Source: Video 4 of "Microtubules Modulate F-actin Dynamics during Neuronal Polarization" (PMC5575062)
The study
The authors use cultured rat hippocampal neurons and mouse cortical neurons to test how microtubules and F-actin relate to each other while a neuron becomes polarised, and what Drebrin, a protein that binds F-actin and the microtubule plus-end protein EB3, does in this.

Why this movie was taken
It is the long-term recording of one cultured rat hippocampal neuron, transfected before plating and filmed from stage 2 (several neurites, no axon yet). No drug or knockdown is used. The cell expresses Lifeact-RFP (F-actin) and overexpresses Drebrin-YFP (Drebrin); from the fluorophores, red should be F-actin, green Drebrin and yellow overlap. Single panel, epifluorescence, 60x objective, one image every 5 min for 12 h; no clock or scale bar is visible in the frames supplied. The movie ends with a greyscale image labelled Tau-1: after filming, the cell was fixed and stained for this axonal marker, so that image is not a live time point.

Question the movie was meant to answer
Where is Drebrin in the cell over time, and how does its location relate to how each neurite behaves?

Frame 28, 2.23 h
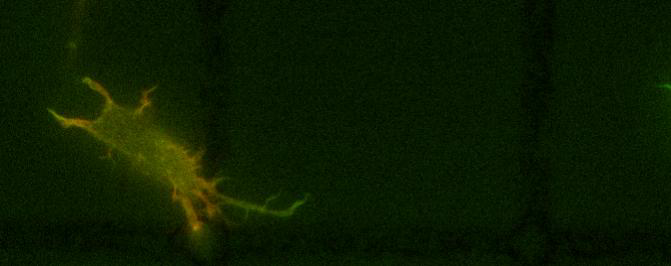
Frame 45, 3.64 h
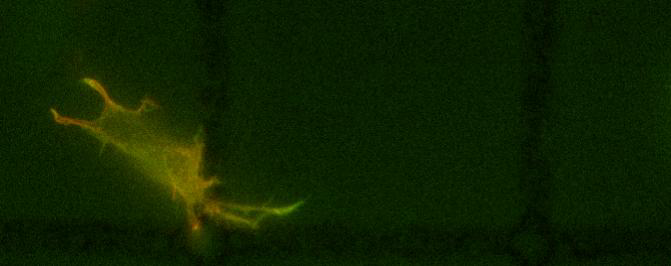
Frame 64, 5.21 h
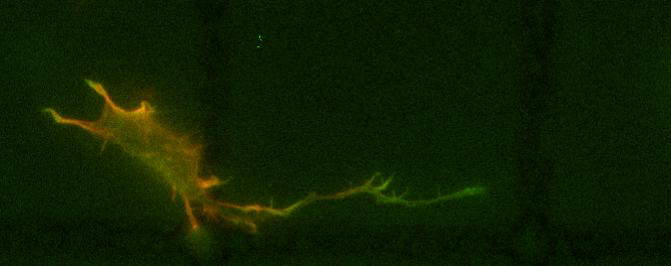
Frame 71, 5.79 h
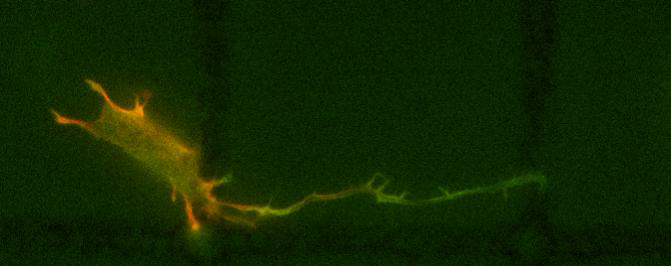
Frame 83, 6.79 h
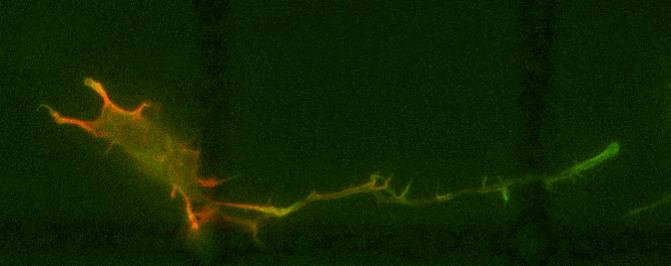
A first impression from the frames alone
Tau-1 clusters may record where the axon tip paused or reversed. Seen: Tau-1 along the axon is clustered rather than smooth. By eye, clusters lie near the end of the neurite's first plateau (1.99-3.64 h), the bent growth cone site (4.39-4.47 h), the tip position around 5.13-5.21 h, the tip just beyond the dark strip (about 5.8-6.1 h), and the long-stall site (8.1-10.6 h). The notes link Tau-1 to filopodia sites but not to the order of pauses. A mismatch is the 6.79-7.45 h pause, which has no equally obvious cluster. Inference: a paused cone may accumulate looped or bundled microtubules, or local phosphatase activity, and leave them behind as a tau-rich node. Paused growth cones are known to mark later branch sites in other neurons. Thickness and varicosities could also create bright spots.

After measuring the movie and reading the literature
Axon pauses do not predict Tau-1 clusters
In the one neuron that can be tested, 5 of the 8 bright patches of the axon marker Tau-1 lie on shaft that the growing tip crossed without a long pause, and the patches follow places with lasting side filopodia and more actin better than places where the tip lingered.

Limits first. Only one neuron of the paper has both a tip history and Tau-1, with three long pauses. The needed normaliser (volume, tubulin, total tau) does not exist here, so cause cannot be tested and a weak effect cannot be excluded.

The patchiness is real: eight unsaturated Tau-1 peaks along the axon. It is not simple leakage from the reporters, because the proximal loop, the brightest measured region in both Drebrin and Lifeact, has the least Tau-1.

The pauses are real. The tip hovered at s=94-144 for about 1.7 h, advanced steadily at 8.5 px per 5 min from about 4 to 6.6 h, halted near s=430 until 7.5 h and stalled near s=459 until 10.6 h.

The two maps do not match well. Five of eight peaks lie in the stretch crossed steadily, where the tip spent 5-15 min, no more than at bare shaft. Three of eight lie within 12 px of a pause, which favours the finding, but peaks cover 40% of the shaft and two of three pauses having one within 10 px is expected by chance (p=0.34). Mean Tau-1 at the three pauses is at the 46th, 32nd and 93rd percentile (p=0.17), and is no clearer after dividing by Lifeact or Drebrin, although the plateau peak stays fairly high. Dwell correlates at -0.19, or 0.01 with the stall included. Slow steps in the advance are no richer in Tau-1 than fast ones (7 vs 27, p=0.77), though two hesitations hit clusters. Planted dwell signals of half or equal strength were found in 80% and 100% of runs.

Tau-1 follows present structure better: persistent filopodia and Lifeact at 0.54-0.61, aligned by axon shape alone, as Fig 3d also suggests. Six of seven filopodial sites reach sustained signal within 10 min of tip passage, and one growth cone fork is seen directly. This reading has weak points. Only 4 of 7 peaks are within 10 px of a filopodial site (5 of 7, p=0.08, with a warp that used filopodia), two filopodial sites have little Tau-1, and normalising to Lifeact leaves a weak link. Thickness may be enough. Splayed microtubules or dephosphorylated tau are untested.

By eye, clusters can be matched to tip positions because a growing tip occupies every position once; that is no evidence without dwell time. The stall signal is confounded by a protrusion and by the ordinary distal rise of tau (PMC4932628).

The paper uses Tau-1 only to name the axon. I found no print source linking Tau-1 to pauses; the proposed link is not supported in its own cell.

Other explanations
1) Pause memory (the finding). For: 3 of 8 peaks lie near a pause, the stall region is at the 93rd percentile, and the plateau peak survives Lifeact normalisation. Against: 5 of 8 peaks lie on shaft crossed in 5-15 min per 20 px; no dwell correlation; no test at pauses beats circular placement (p 0.17-0.68); 25 min at s=340-360 gave mean Tau-1 of 114, near the lowest. The stall site also has a protrusion and is distal. A weak effect is not excluded with 3 pauses. Likelihood 10%. 
2) Growth-cone shape change on passage. For: the cone bends and forks near s=176 in frames 53-57 and leaves filopodia (1 event seen); off-axis Drebrin in the first 4 frames after passage correlates with Tau-1 (0.43 for s=85-440; 0.28-0.30, p 0.009-0.06, in the mid shaft). Against: post hoc, may be the same filopodia seen early. Compatible with the best explanation; 20% that it adds anything. 
3) Reporter bleed-through. Against: the proximal loop is the brightest region measured in both reporters (289, 807) and has the lowest Tau-1 (111); Tau-1/Drebrin spans 0.38 to 2.65. 5%. 
4) Fixation or staining beads. Texture is punctate; no live tau to exclude it. 15% for part of the pattern.

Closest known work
Nearest opened: PMC4421749 (by keyword): tau cross-links microtubules and actin in vitro, and the authors suggest a role in growth cones and at axon branch points. Same: tau where actin and microtubules meet. Different: no tip history, no clusters along an axon. What is left as new: nothing established; only that Tau-1 in this one axon does not track pauses. 
PMC4932628 (by keyword): endogenous tau rises toward the growth cone, so the distal rise is ordinary; overexpressed human tau is mainly excluded from filopodia, against reading tau inside filopodia. 
PMC8899016 (by keyword): axonal actin patches, with drebrin as a positive regulator, give rise to filopodia; no tau map. 
PMC2696597 (by keyword): actin filopodia along hippocampal axon shafts. 
PMC11491807 (by keyword): tau loss alters branching and growth cone turning. 
PMC10987652 and PMC8610419 (by keyword): nothing found on growth cone pausing. 
PMC5575062: the source. 
That paused growth cones mark branch sites is recalled from memory; no open paper testing it was retrieved. No paper relating Tau-1 to tip dwell was found.

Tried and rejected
A first tip detector lost the thin shaft late on and was replaced. A first shape registration collapsed to zero scale; its 'geom' rows in a check are discarded and it was redone with a constraint. The landmark warp used filopodia to align and is circular for the filopodia test, so the shape-only map is relied on; but shape alone fixes position along straight shaft poorly, and the two maps differ by up to about 12 px (368 vs 380). Tip lags 0-40 px were tried; only 40 px was positive and is not claimed. Post-fixation Lifeact (Fig 3d) could be seen but not measured. An earlier claim that the peaks sit 0-7 px from filopodia held only in the warped map and is withdrawn.

